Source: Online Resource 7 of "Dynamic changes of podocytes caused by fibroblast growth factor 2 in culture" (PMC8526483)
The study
The authors grow podocytes (visceral epithelial cells of the kidney glomerulus) from glomeruli of male Sprague Dawley rats, on laminin-521-coated glass in serum-free medium with all-trans-retinoic acid. In this culture the cells have cell bodies and branching primary processes that interdigitate with those of their neighbours. The authors add FGF2 and examine cell shape, cell junctions, the cell cycle and behaviour after scratching.

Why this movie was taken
It belongs to the in vitro scratch assay. On day 7 after subculture the cell layer was scratched with a pipette tip, leaving a cell-free space, then kept with 20 ng/ml FGF2 until day 8. Phase-contrast time-lapse, a single panel with no fluorescent marker; no untreated control is shown in this movie. Images were taken every 10 min for 24 h and play at 15 frames/s; many frames in the file are repeats (about 144 of 293 are distinct). No clock is printed. Scale bar 50 µm.

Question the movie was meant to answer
What do podocytes near the scratch, and those farther from it, do over 24 h in the presence of FGF2?

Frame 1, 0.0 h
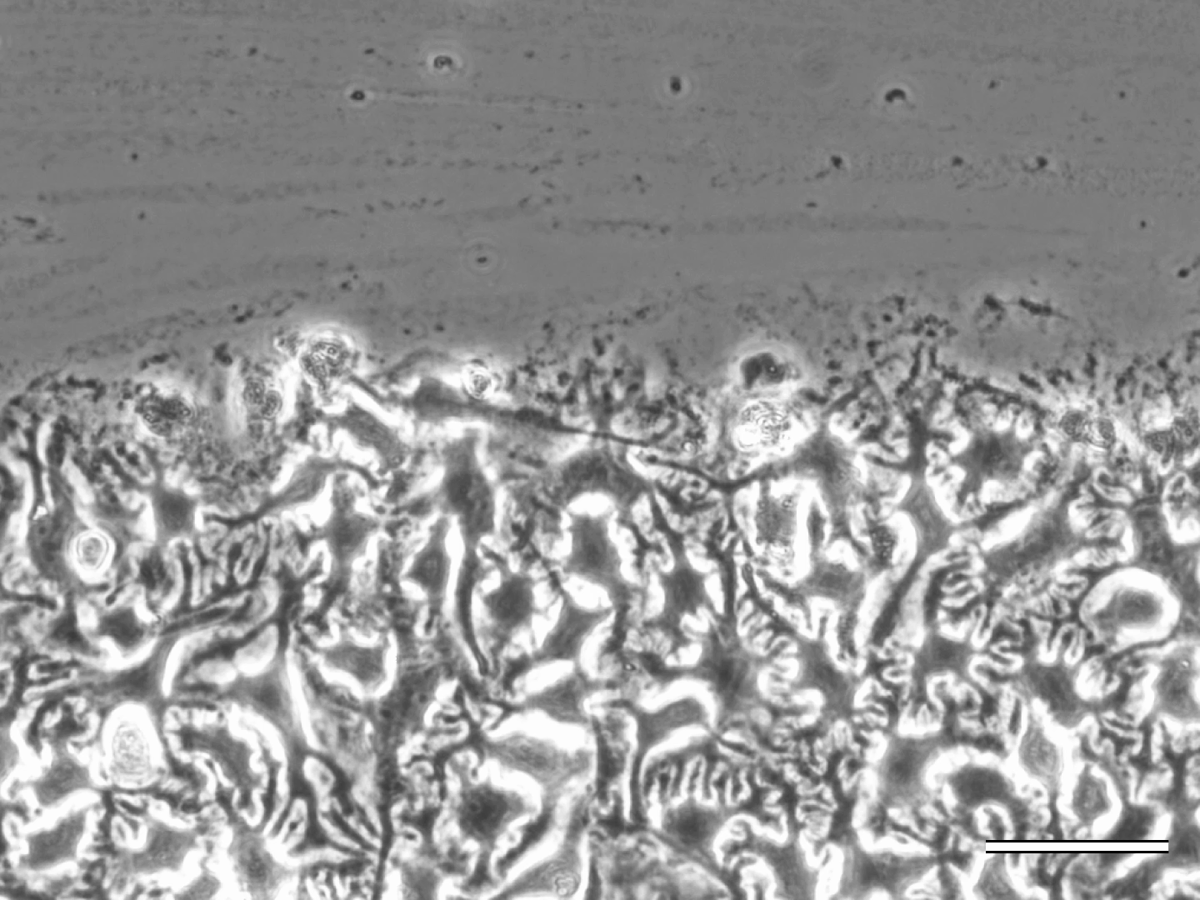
These are primary podocytes, the glomerular epithelial cells that wrap capillaries with interlocking processes and hold the filtration barrier together. Each has a cell body and thick, microtubule-supported primary processes; in vivo these branch into actin-based foot processes joined by slit diaphragms. Mature podocytes are normally post-mitotic and firmly anchored, so a lost neighbour must be compensated mainly by survivors spreading or shifting. The scratch tests that capacity by giving cells a free edge, while FGF2, which in many cells acts through receptor tyrosine kinases to promote motility and proliferation, may loosen their differentiated arrangement.

Away from the wound the culture is still well differentiated: dark, thick cell bodies send out branching processes that mesh with their neighbours' in comb-like and meandering borders, outlined by phase halos that indicate cells standing tall rather than spread flat. At the margin, the tip has torn this network, leaving rounded, granular, probably dying cells and a fringe of dark fragments, likely remnants of severed processes still stuck to the laminin. A few surviving edge cells are stretched along the wound. No broad lamellipodium yet enters the gap, so migration has not visibly begun, and without an untreated control, later changes cannot be assigned to FGF2 alone.

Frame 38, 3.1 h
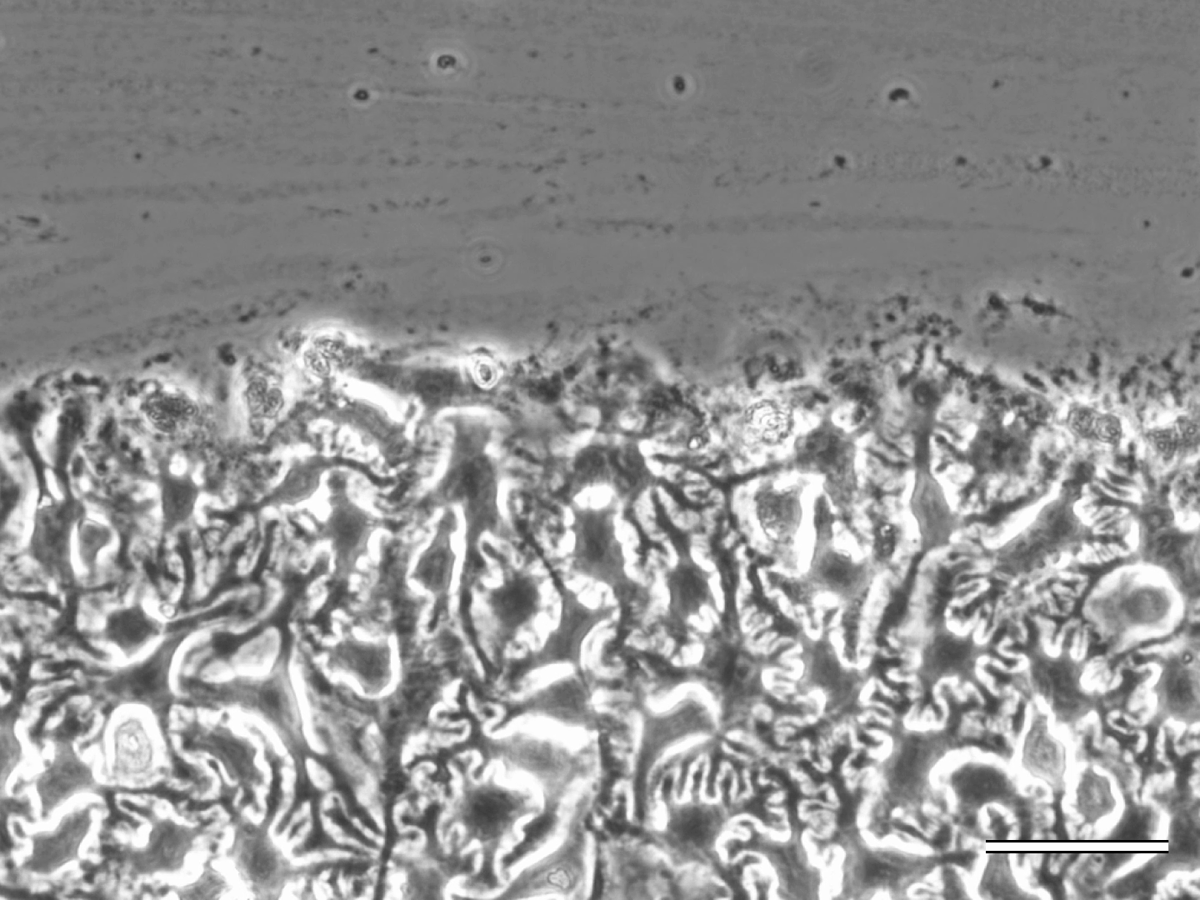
The wound-edge podocytes are starting to remodel, while the network behind them holds. The cell stretched along the margin loses its long sideward process within the first hours, leaving a shorter body, as expected if tension fell or adhesions let go after neighbours were torn away. Just behind it, a podocyte broadens its wound-facing end into a blunt front by about 1 h and keeps it. Nearby, a thin, smooth-edged sheet appears among the debris, probably an early lamellipodium driven by Rac-dependent actin assembly as the cell regains laminin. Advance is only a few micrometres, and the gap remains open.

The dark rounded cell at the margin loses its halo and fades. This could be flattening, but lysis is also plausible.

Farther back, interdigitating borders and cell bodies stay largely in place, with only small shape changes. So early remodelling is mainly local to the free edge, even though all cells share the FGF2; any wider loosening must be slower.

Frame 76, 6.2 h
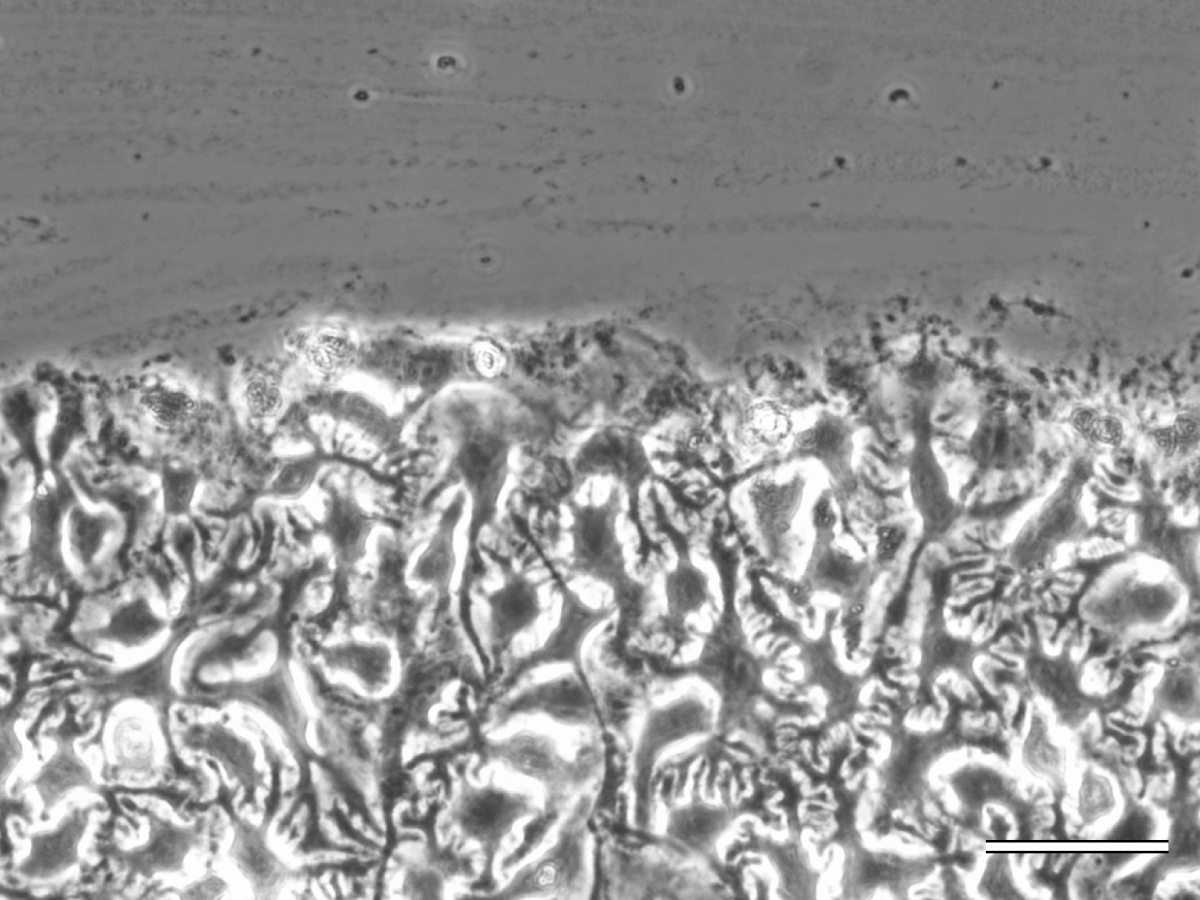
The podocytes at and just behind the margin are polarizing toward the wound. The one with the blunt front spreads it into a broad, thin fan that creeps steadily forward by roughly 6 µm and widens most after about 5 h, while a long, narrow process still holds its rear. Branched actin assembly and new laminin adhesions probably drive the front, with the rear not yet released. The cell stretched along the margin, ahead of the fan, also moves: its straight wound-facing edge gains 6–9 µm and its nucleus, now readable, a few micrometres. The sheet among the debris beside it widens and gains a curved edge, strengthening the lamellipodium reading. Another cell along the margin spreads a thin fan around its wound-facing process, and its body shifts that way, so more than protrusion is under way.

Several rows back, one podocyte's process becomes a thin, straight strand, as if stretched or losing side contacts. Some nearby borders simplify, but most comb-like interdigitations persist. Remodelling may therefore be starting to reach inward, perhaps through tension from leading cells, or FGF2 may be loosening contacts directly; this movie cannot separate them. The gap is still essentially empty: cells are mostly reoccupying the damaged fringe.

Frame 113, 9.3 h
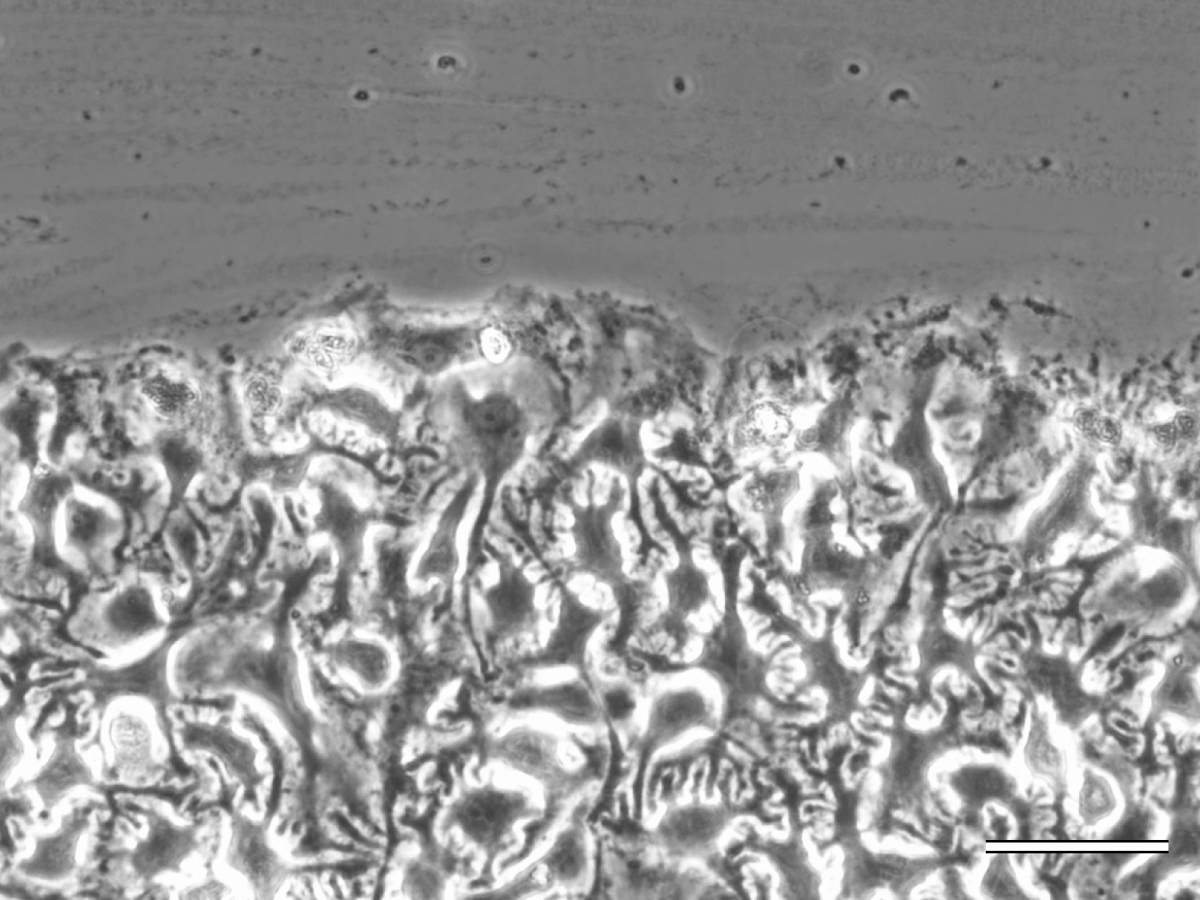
The edge podocytes move from protruding to carrying their bodies forward. In the fan-shaped cell the front gains about 6 µm, but the nuclear region advances 10–12 µm into the fan, and a nucleolus becomes clear as the cell flattens. Its rear process narrows while its tip stays fixed, so actomyosin is probably pulling the body forward against front adhesions before the tail lets go. Farther along the margin, the other polarized podocyte behaves similarly: its body shifts woundward and its broad, branched rear thins to a narrow neck.

The gap itself is now being entered, slowly. The cell lying along the margin and the sheet beneath the debris each push their edges another 6–9 µm, and both have crossed the fringe onto cleared surface, roughly 11–17 µm ahead of where the edge stood at 3 h. That is a creep of about 2–3 µm per hour, as expected for cells still building adhesions.

Several rows back, a curved podocyte steadily spreads a thin sheet across the bright space beside it. Flattening therefore reaches cells without a free edge, consistent with relayed tension or with FGF2 acting directly. Most comb-like borders there persist, so deeper remodelling remains patchy.

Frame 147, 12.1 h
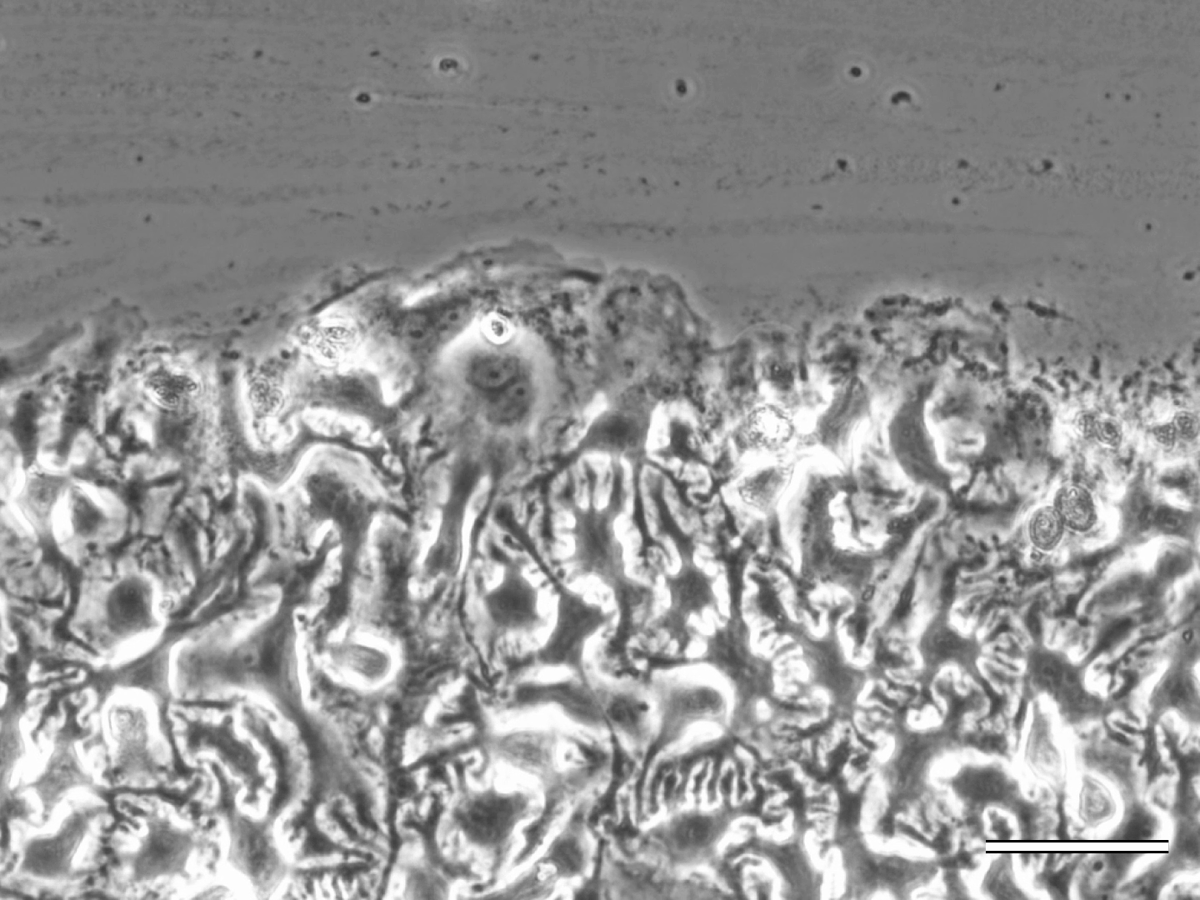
The wound front speeds up on the cleared surface, led by the podocyte that has lain along the margin since the start. Its thin lamellipodium gains about 11 µm in under three hours, against about 15 µm in the six before, and carries attached fragments on its rim. By about 12 h two nuclei, each with a nucleolus, are readable in its body, so the leader is one elongated, binucleate cell. The neighbouring sheet beneath the debris keeps pace, and a second thin, ruffled sheet emerges near one end of the margin from about 10 h, so re-entry no longer depends on a single site.

Behind the leader, the fan-shaped podocyte carries its nuclear region, which resolves into two overlapping nuclei, another 10 µm forward. The fan's front advances less, and its neck broadens and pales while a fine tail persists; the body is probably flattening as contractility draws it off its old adhesions.

One row back, another podocyte acquires a smooth, continuous wound-facing edge, while deeper combs mostly persist.

One podocyte near the margin is lost in place. Between about 10.5 and 11.5 h its elongated body turns granular, loses its bright contour and condenses into two granular ovals. Death is likelier than division, because no compact mitotic stage or chromosome plate precedes it.

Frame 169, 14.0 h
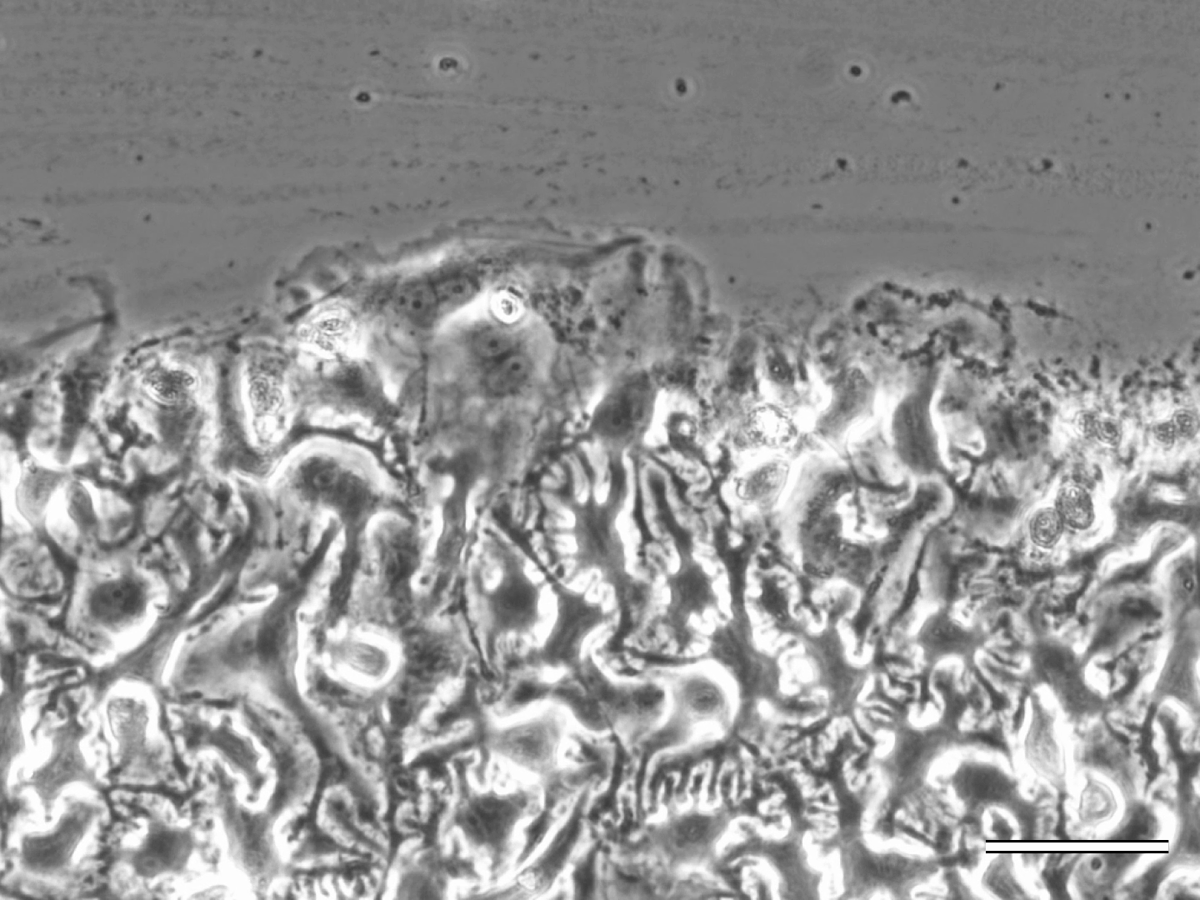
The wound-edge podocytes are spreading and moving as flattened cells. The leading binucleate podocyte advances its lamellipodium another 7–8 µm and widens it sideways with a ruffled rim. Its two nuclei move woundward by a similar distance, so the cell body is following its front rather than being left behind.

Just behind, the fan-shaped podocyte moves its pair of nuclei about 8 µm woundward. Its former neck fills out into a broad, pale, straight-sided body, while slender rear strands stay attached. It keeps pace with the leader's rim, so the two move as neighbours, though physical coupling cannot be shown here.

Protrusion is uneven: near one end of the margin, a thin sheet extends, then narrows to a hooked spike from about 13 h, perhaps because its adhesions are weak. The debris-capped front on the other side gains only a few micrometres.

Deeper combs largely persist. The two granular ovals left by the collapsed podocyte stay put and do not spread, which favours death over division.

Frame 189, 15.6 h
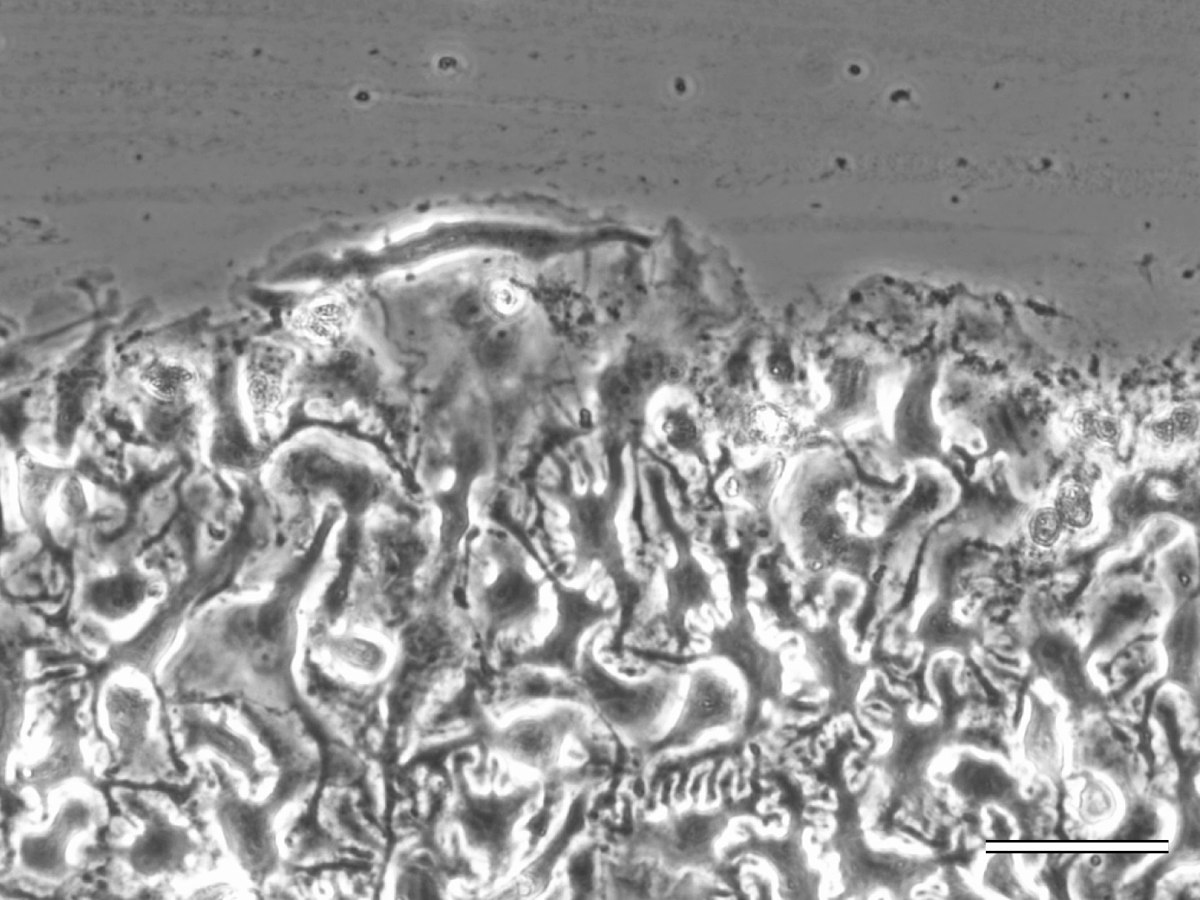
The leading podocyte lets go of its rear and compacts behind its lamellipodium. A straight tether trailing from it beside the fan-shaped neighbour becomes beaded by about 14.8 h; its beads move woundward, and by 15.6 h it is gone. Over the same period, the flat cell body narrows into a dark, haloed arch along the wound, with the clearest separation behind it after 15.4 h. This fits detachment of old adhesions and actomyosin contraction, the body thickening as it shortens from back to front. The body moves forward roughly 15 µm, while the thin rim ahead gains only about 6 µm.

The fan-shaped podocyte spreads into the vacated ground, losing its bright front border and becoming broad and irregular. Release by the leader may have freed space, but this also shows that the two can separate, so they are not simply towed together.

The sheet beside the leader extends about 10 µm along the margin. Deep behind the leader, comb-like borders have thinned visibly, while those farther along the wound mostly hold. Most of the gap remains empty.

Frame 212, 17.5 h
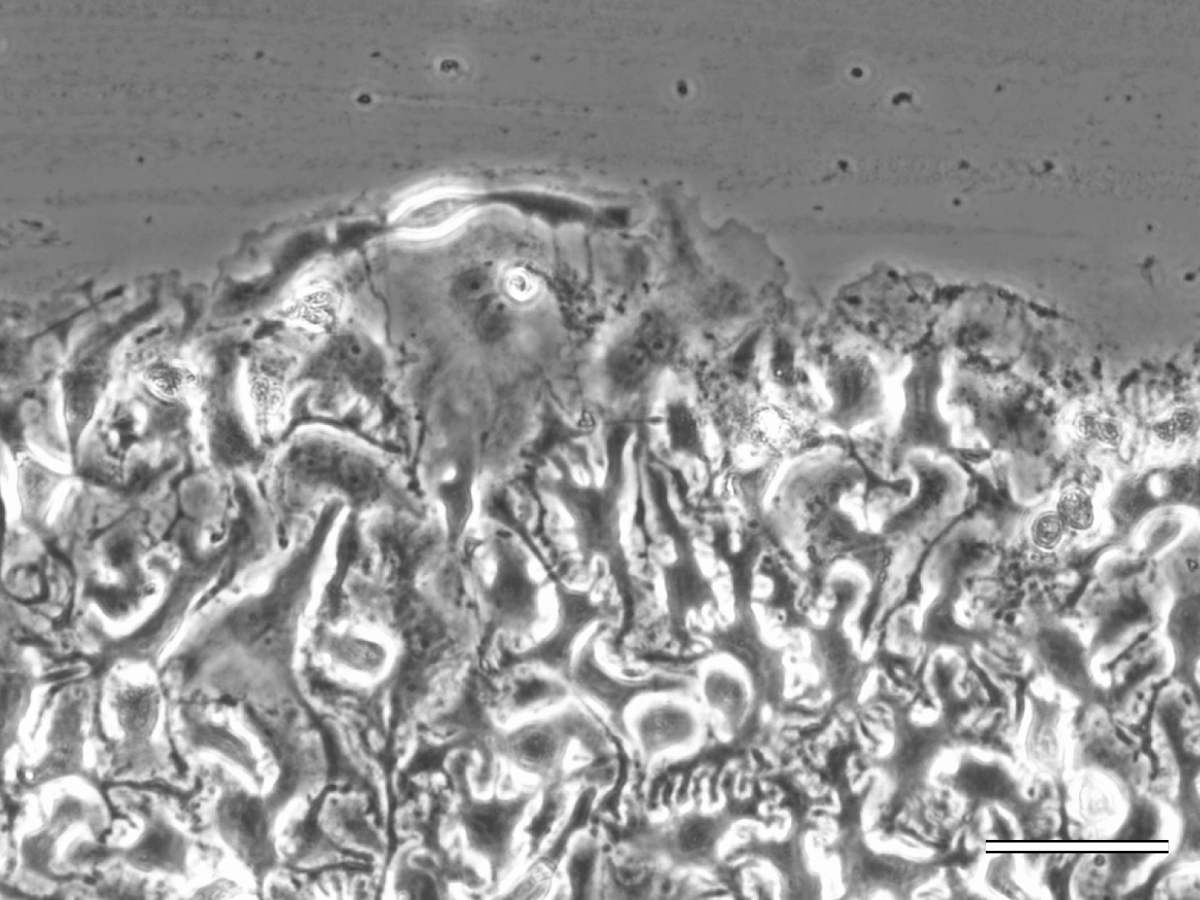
The leading podocyte keeps advancing while it reshapes. Its arched body and thin rim each move about 9 µm farther into the gap, its middle thickens into a strongly haloed hump, and one end shortens by about 5 µm after roughly 17 h. The opposite flank instead spreads a thin lamella along the wound, so contraction and protrusion probably operate in different parts of the front.

Beside it, the neighbouring sheet widens its lamellipodium by roughly 10 µm, and a dark nuclear region behind moves woundward about 7 µm, so this front is now being followed by a body. The fan-shaped podocyte stays broad and flat, its two nuclei advancing about 5 µm.

Deeper in the layer comes an abrupt event. One tall, haloed podocyte body, dark and granular at 15.6 h, elongates and by about 15.9 h has become two haloed lobes roughly 15 µm apart, which then stand up separately. The speed and the lasting separation suit cytokinesis, but no chromosome plate or daughter nuclei can be resolved, so sudden recoil of one cell, or exposure of a neighbour, remains possible.

One row back, a podocyte flattens and loses halo. Many deep combs persist, mainly away from the leader.

